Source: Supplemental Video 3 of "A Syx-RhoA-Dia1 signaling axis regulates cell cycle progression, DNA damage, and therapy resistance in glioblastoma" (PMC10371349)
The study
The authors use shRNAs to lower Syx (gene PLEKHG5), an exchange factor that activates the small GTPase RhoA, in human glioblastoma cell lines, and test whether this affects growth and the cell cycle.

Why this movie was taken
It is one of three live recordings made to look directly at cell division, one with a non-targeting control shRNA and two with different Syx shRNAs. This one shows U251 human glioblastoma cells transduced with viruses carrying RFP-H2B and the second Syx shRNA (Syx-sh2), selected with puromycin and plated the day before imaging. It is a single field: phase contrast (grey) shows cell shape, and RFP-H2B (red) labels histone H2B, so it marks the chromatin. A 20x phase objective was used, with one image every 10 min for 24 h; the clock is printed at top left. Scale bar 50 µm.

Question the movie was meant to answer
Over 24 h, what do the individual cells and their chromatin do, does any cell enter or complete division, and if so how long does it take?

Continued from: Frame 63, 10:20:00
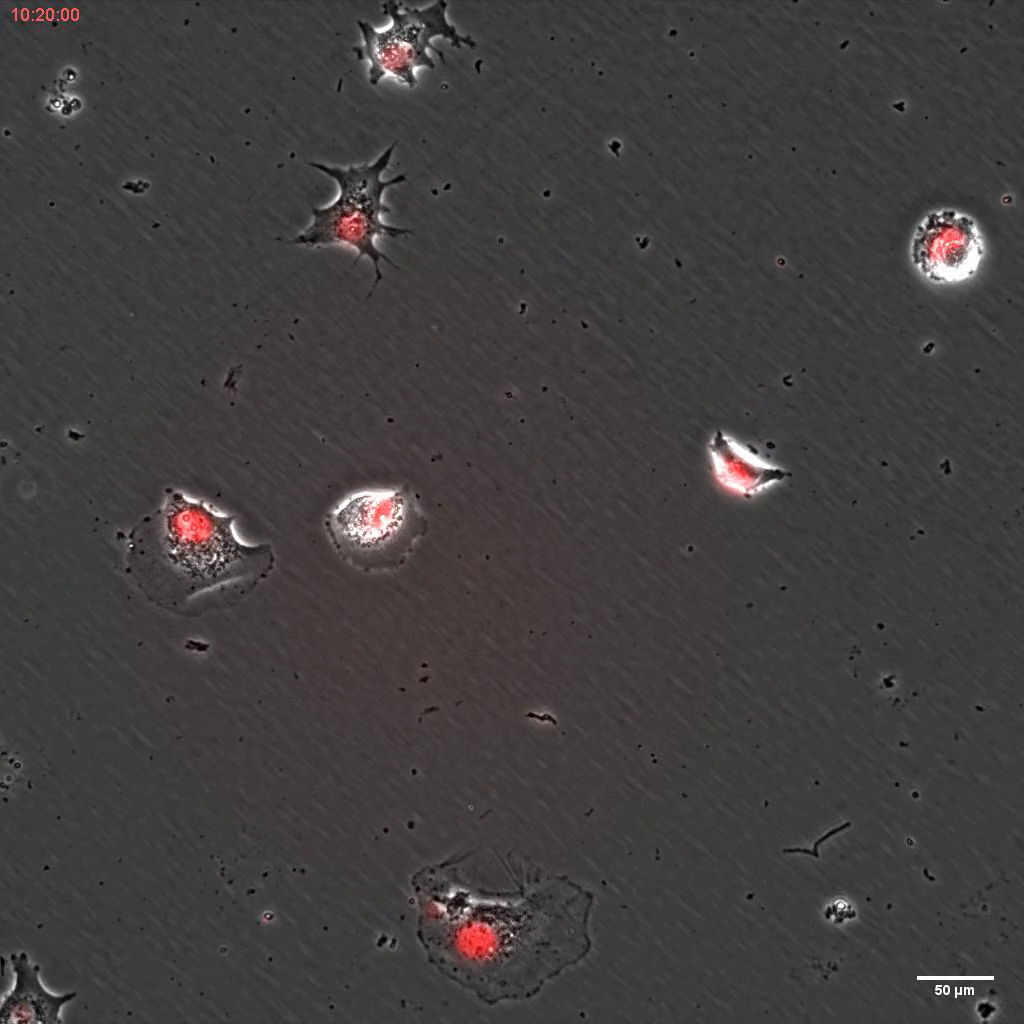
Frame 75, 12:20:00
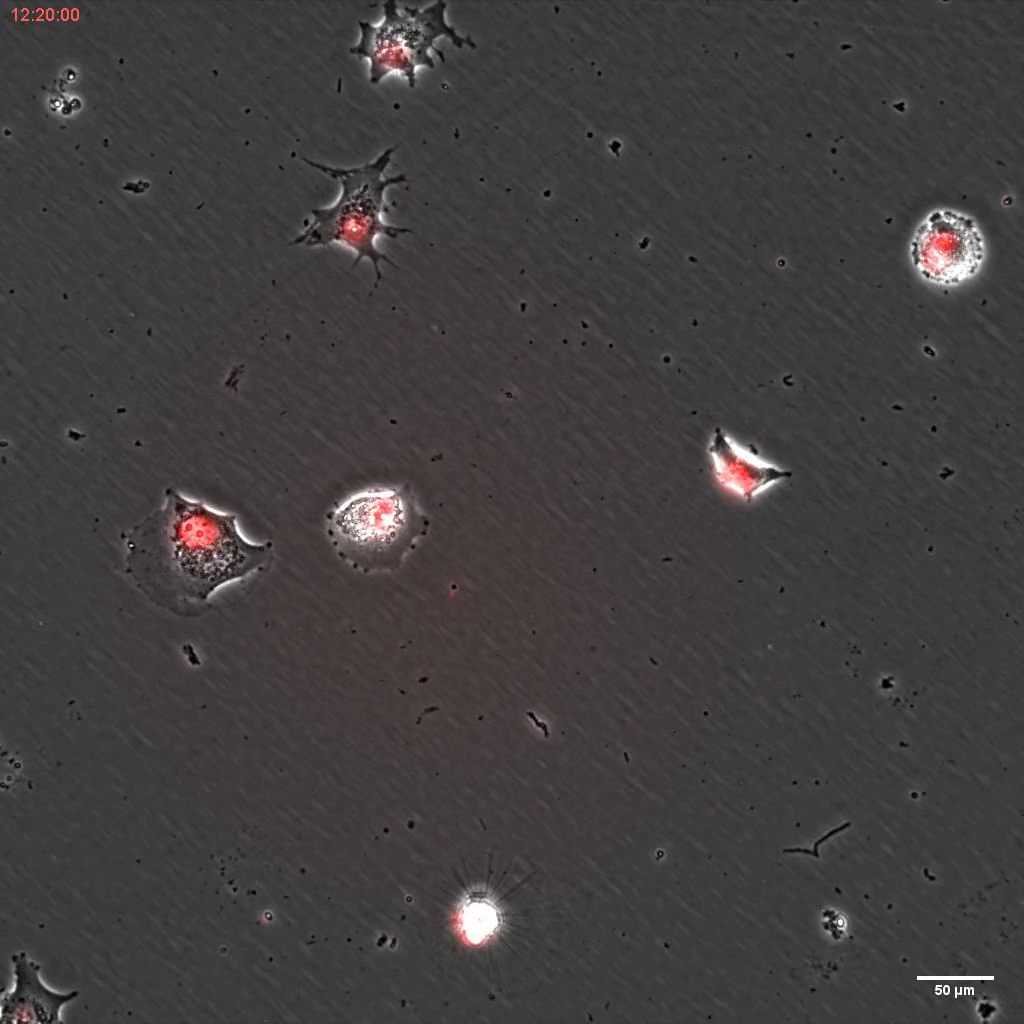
The widest flat cell abruptly contracts into a refractile ball. At 11:40 it is still spread, with its upper edge drawn in almost to the perinuclear granules; by 11:50, one frame later, its roughly 115 µm lamella has collapsed to a body about 30 µm across, leaving radial retraction fibres anchored to the substrate. Strong actomyosin contraction probably drives this, so Syx knockdown has not abolished contractility in this cell.

Mitotic rounding and apoptotic contraction both fit. Speed does not decide it: in the companion Syx-sh1 recording, cells that go on to divide also round within about 10 minutes. The flat interphase nucleus at 11:40 and the lack of preceding condensation favour collapse or death. The phase-bright body hides most of the chromatin, so the thin H2B rim seen outside it does not give the chromatin's true position, and a plate could be missed. The small H2B body is no longer resolvable.

The larger granular cell pulls in its lamella beyond the earlier ridge, which becomes a smooth concave margin by 12:20, supporting a contractile arc there; its nucleolus-like areas persist. The small angular cell meanwhile flattens and gains a third attached corner, uncovering a broad nucleus. The round cell rearranges without separation. No division is completed.

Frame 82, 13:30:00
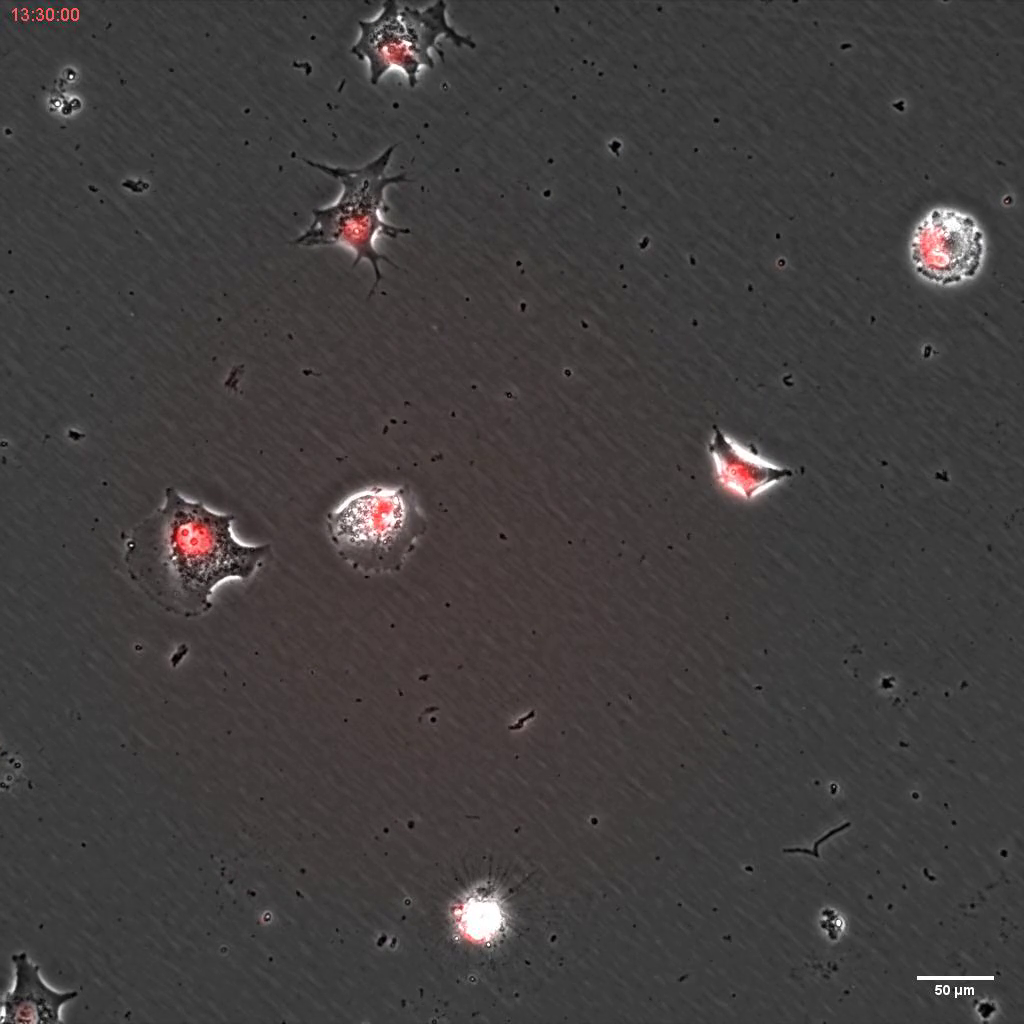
The collapsed cell stays rounded without dividing, and death now looks likelier than mitosis. A hundred minutes after rounding, it has neither respread nor produced daughters. In the companion Syx-sh1 recording, two dividing cells begin to cleave 40 to 60 minutes after rounding. From about 13:00 its smooth outline becomes knobbly, with small rounded bodies at the margin. Blebbing driven by cortical contraction, as in apoptosis, would explain this. A prolonged mitotic arrest remains possible because the bright body hides nearly all the chromatin except a thin rim, and arrested cells can bleb too. Some retraction fibres still hold it to the substrate.

The round cell's H2B swings back to one edge, mostly by 13:00, and curls there while the opposite cytoplasm loses its brightness. This reversal supports internal rearrangement or slow rolling over mitotic progression.

The larger granular cell deepens both concave margins, narrowing the arm between them, as its nucleus moves about 6 µm away from the upper edge. Actomyosin tension between fixed adhesions probably persists; nucleolus-like areas still indicate interphase. The isolated star-shaped cell begins to fray, one broad side corner thinning into strands.

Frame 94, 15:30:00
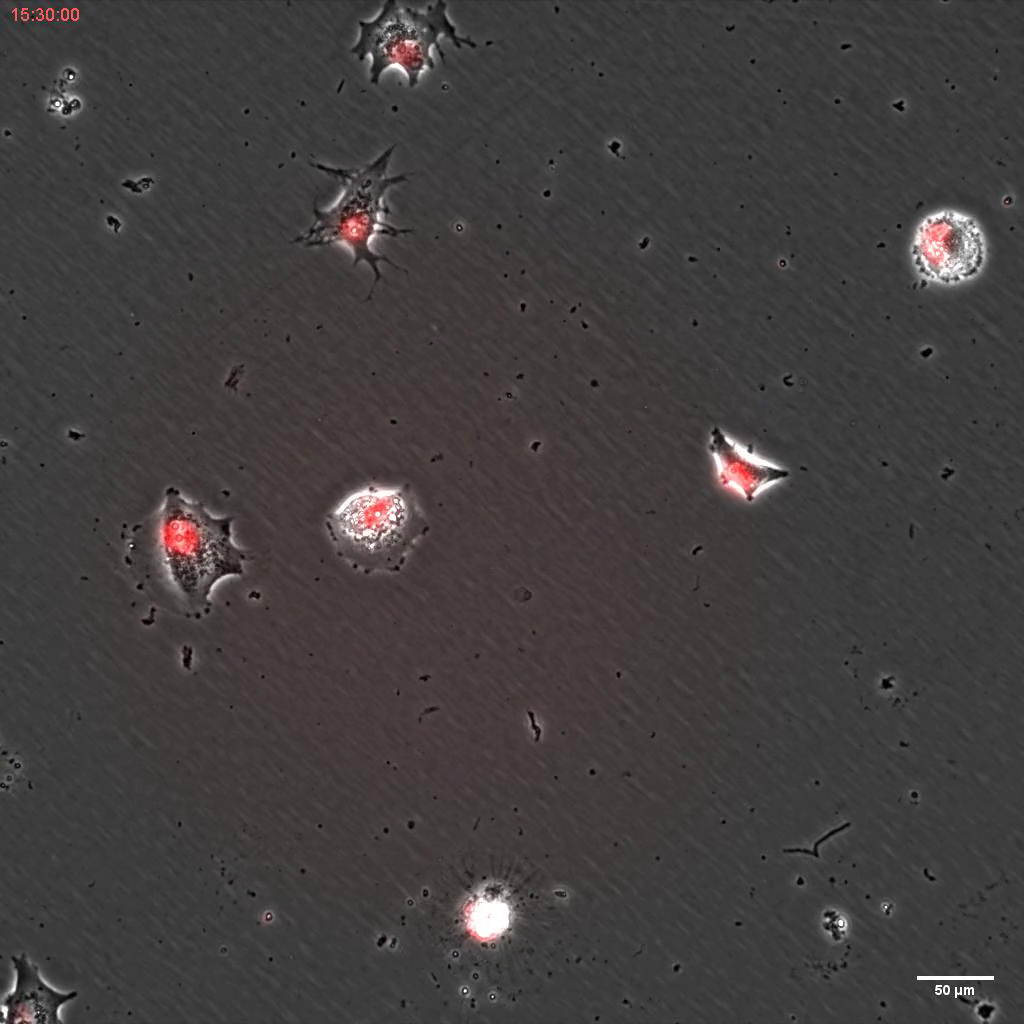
No cell enters or completes division by 15:30; the main event is further contraction of the larger granular cell. Its arm shortens by roughly 15 µm, mostly by 14:30, and the upper notch flattens as its outer anchor is drawn in. Actomyosin tension probably overcame an adhesion there. The cell then becomes more elongated, its nucleus shifting about 8 µm toward the thin lamella. Nucleolus-like areas persist, so this is shape change in interphase, not mitotic rounding.

The isolated star-shaped cell also draws in: its body narrows and the web of cytoplasm at one corner becomes a set of strands, while the process tips stay anchored. Retraction of the cell body without release of its adhesions would look like this.

The collapsed cell remains a phase-bright ball about 3.5 hours after rounding, with no daughters. Its outline is a little smoother and its size unchanged, so the earlier knobbly surface was not progressive blebbing. Failure to respread still favours death, but prolonged mitotic arrest is not excluded.

The smaller granular cell's H2B broadens into an irregular oval, supporting a masked interphase nucleus over a metaphase plate. The round cell's chromatin stays off-centre and undivided.

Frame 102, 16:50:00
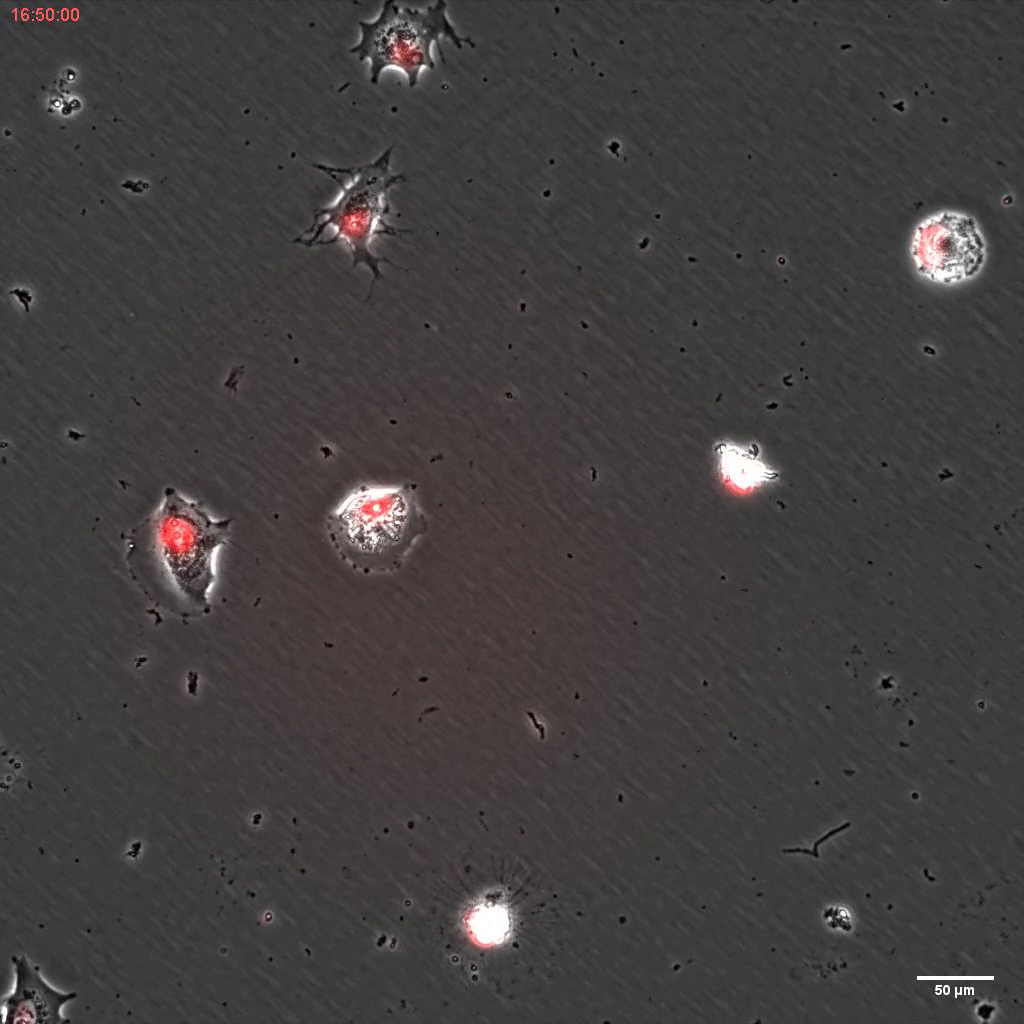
The small angular cell below the round cell now collapses abruptly, the second cell to do so. At 15:50 it is still spread about 50 µm between its pointed corners, with a broad nucleus that shows a nucleolus-like ring; by 16:00 it has pulled in to a bright body about 30 µm across. Strong cortical contraction probably detached its corners, again showing contractility despite knockdown. From 16:10 its margin bears irregular, shifting knobs, and the bright body hides all but a rim of H2B. Collapse straight from an interphase-like nucleus, with persistent blebbing, favours apoptosis-like death over orderly mitotic rounding, but 50 minutes is too short to exclude mitosis.

The first collapsed cell remains a ball five hours after rounding, undivided, making normal mitosis very unlikely. The larger granular cell withdraws the arm between its two notches, mostly by 16:00, merging them into one taut concave margin; its nucleolus-like areas persist. The isolated star-shaped cell narrows further and phase-bright borders appear along its thickening body. The smaller granular cell's H2B narrows again as vesicles spread radially, so its shape still reflects masking or nuclear deformation. No division is completed.

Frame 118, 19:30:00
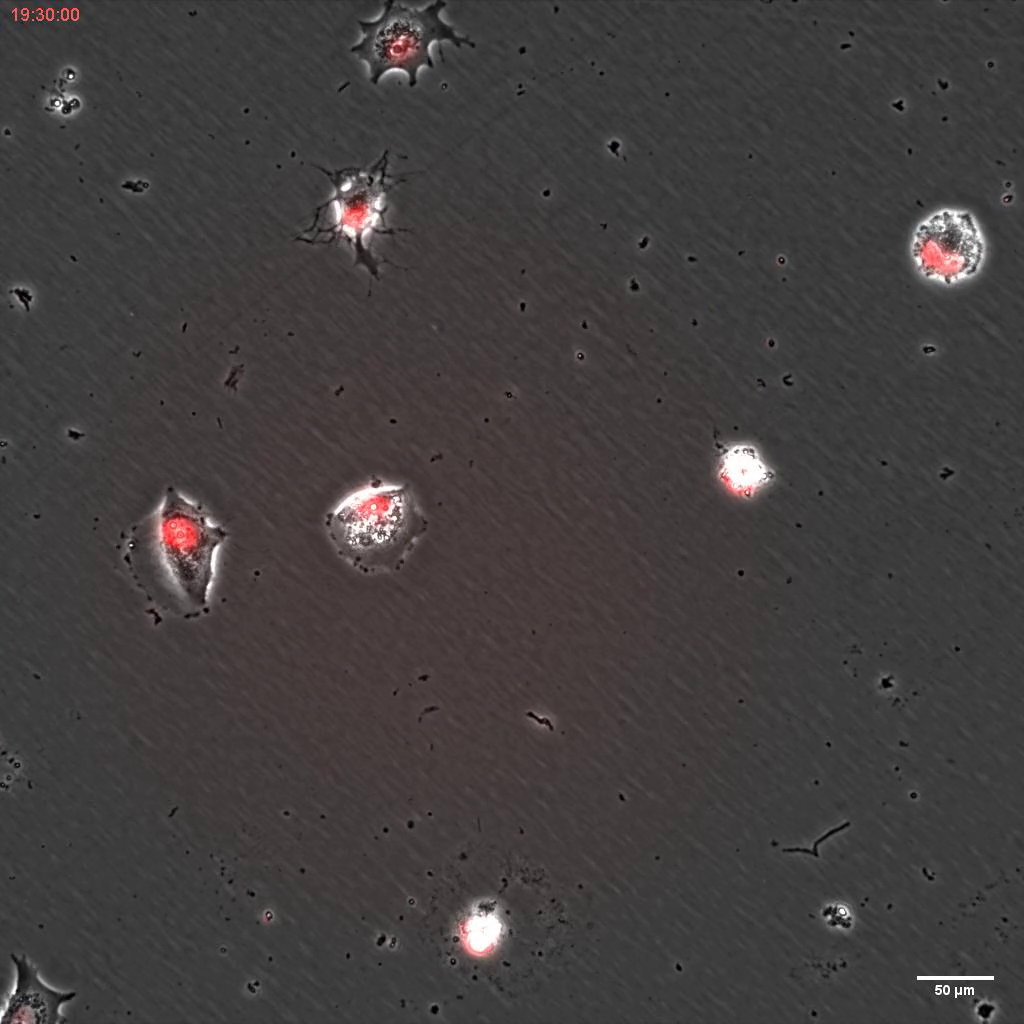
The first collapsed cell suddenly swells a blister and loses its grip on the substrate, and still no cell enters or completes division. Its size and radial fibres are steady to 19:00; at 19:10 a smooth phase-dark bulge about 20 µm wide stands out from one side, the bright body shrinks by about a fifth, and most fibres have given way to granular remnants. The bulge fades by 19:30 and the body has shifted about 5 µm. Membrane ballooning of this kind marks late, lytic death in other cells (PMC5216131), so death is now strongly favoured over mitotic arrest, although no membrane dye confirms it.

The second collapsed cell draws in its last points and becomes rounder by about 18:40. It has remained undivided for some 3.5 hours, with a knobbly margin, which favours death over normal mitosis.

The isolated star-shaped cell goes on contracting gradually, its body rounding up and turning phase-bright between thin processes that stay anchored. Its H2B remains one mass without a plate, so this could be early collapse or slow retraction.

The round cell's chromatin shifts along the edge without separating. The larger granular cell keeps its nucleolus-like areas, indicating interphase.

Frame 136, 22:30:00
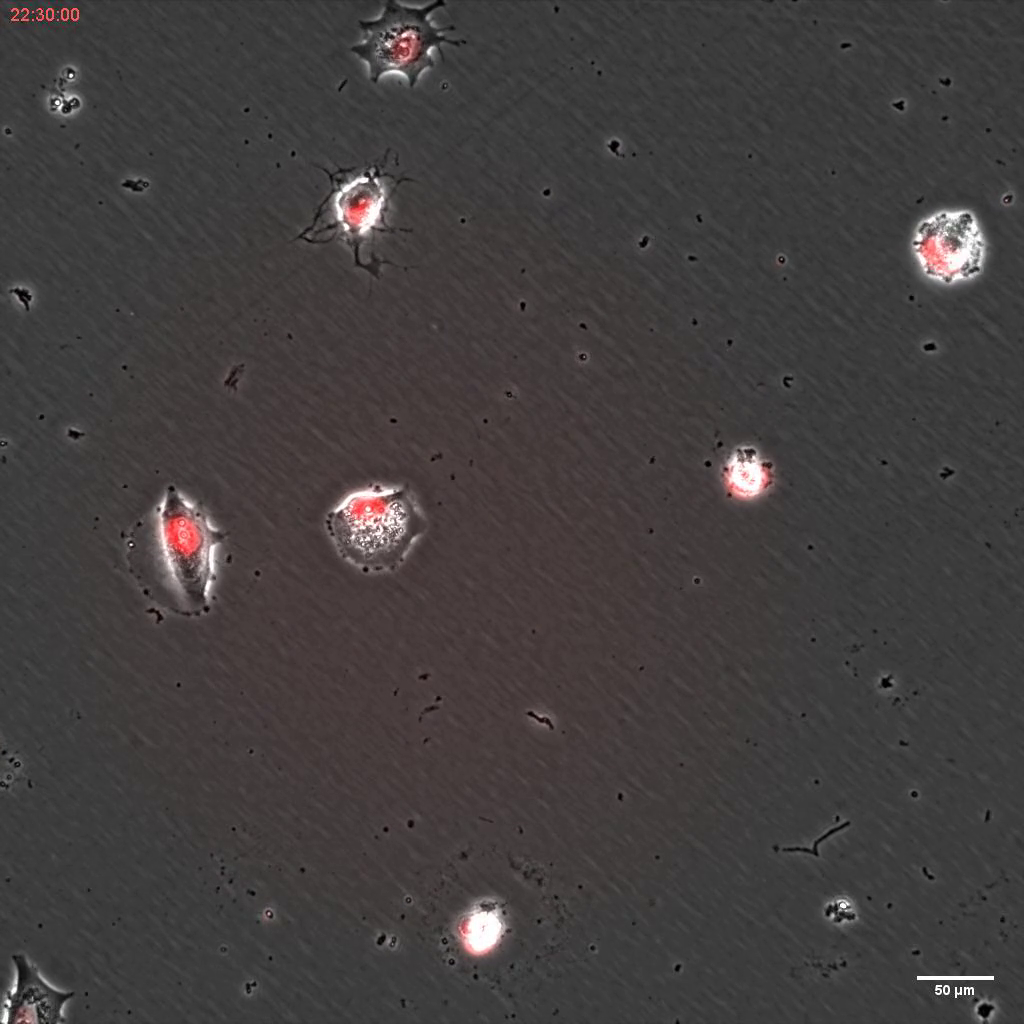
No cell enters or completes division by 22:30; the sharpest event is in the second collapsed cell. Between 21:20 and 21:30 its bright body shrinks by more than a quarter and a dim, blister-like bulge appears on one side, subsiding over the next half hour. As the body loses phase brightness, H2B becomes visible around its margin and sides. No daughters form, so this is not evidence of anaphase. Coming about 5.5 hours after rounding, sudden volume loss with a blister favours membrane failure in a dying cell. The first collapsed cell remains undivided after 10.5 hours.

The star-shaped cell keeps contracting slowly. It draws cytoplasm out of its lower process, which thins to a stalk by about 21:00, and its body becomes a smoother oval among branched fibres that stay anchored. Cortical tension against persistent adhesions probably explains this. Its H2B remains one mass without a plate, and three hours without respreading make a brief retraction less likely.

The smaller granular cell spreads its vesicles more evenly into its lamella, leaving a broader, continuous H2B band against its upper edge; this strengthens the masked, deformed interphase nucleus reading. The larger granular cell keeps its nucleolus-like areas, and the round cell's chromatin remains unsegregated.

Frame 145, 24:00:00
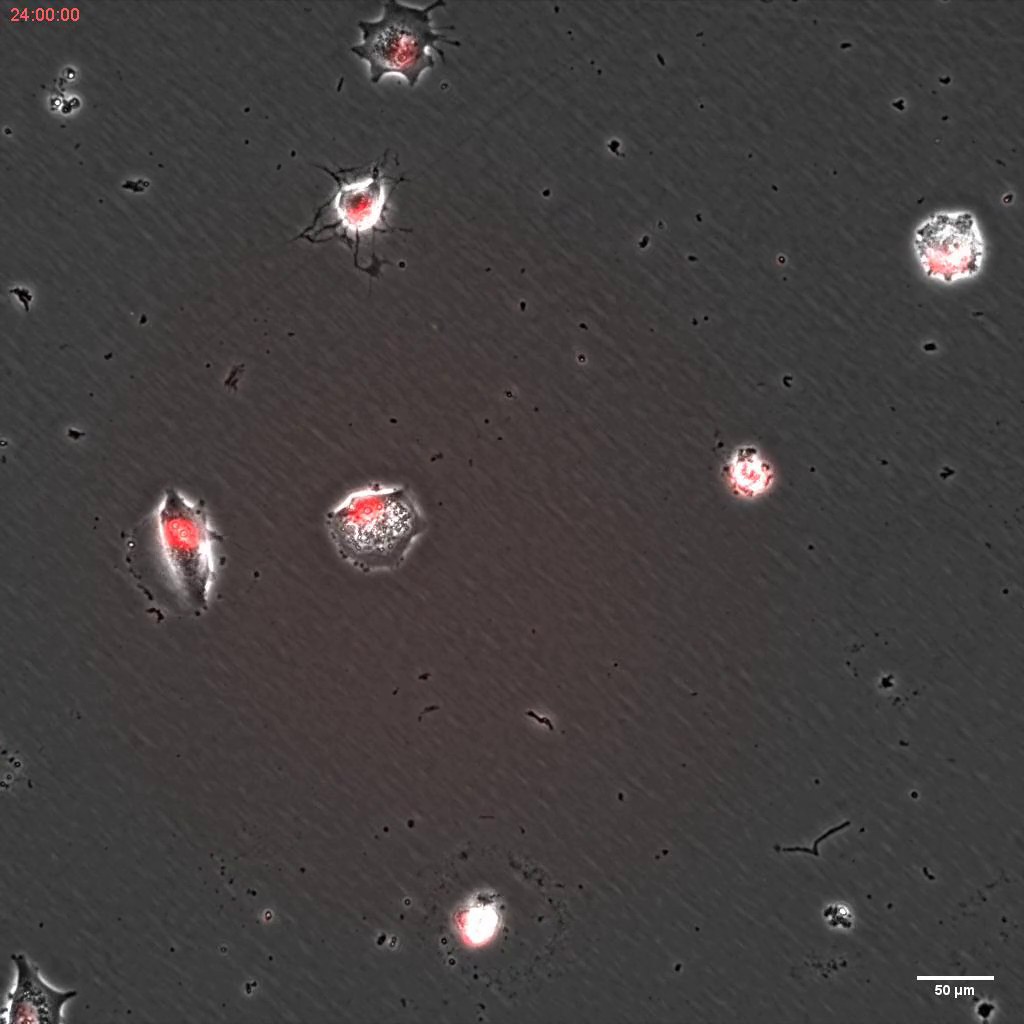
The recording ends with no cell completing division and none visibly forming a metaphase plate or separating its chromatids, so there is no division time to measure. About eight cells with a roughly daily cycle should have divided several times. The attached cells keep interphase-like nuclei, which points to a block or delay before mitosis rather than failed cytokinesis, with deaths removing two of the cells. Selection stress, sparse plating or light damage could contribute, and this field has no control.

In these last 90 minutes, the second collapsed cell's H2B shows as patches across its body. The body is also losing phase brightness, which uncovers chromatin that was hidden, so the patches need not mean that it is breaking up. The first collapsed cell stays rounded and undivided after 12 hours. The star-shaped cell keeps tightening, still tethered by its fibres, its H2B a single mass.

The round cell's H2B moves to its lower margin and looks dimmer and patchier without splitting, partly because bright cytoplasm overlies it. The smaller granular cell's H2B band tilts and now shows nucleolus-like spots, as a deformed interphase nucleus would, and the larger one keeps its nucleolus-like areas.

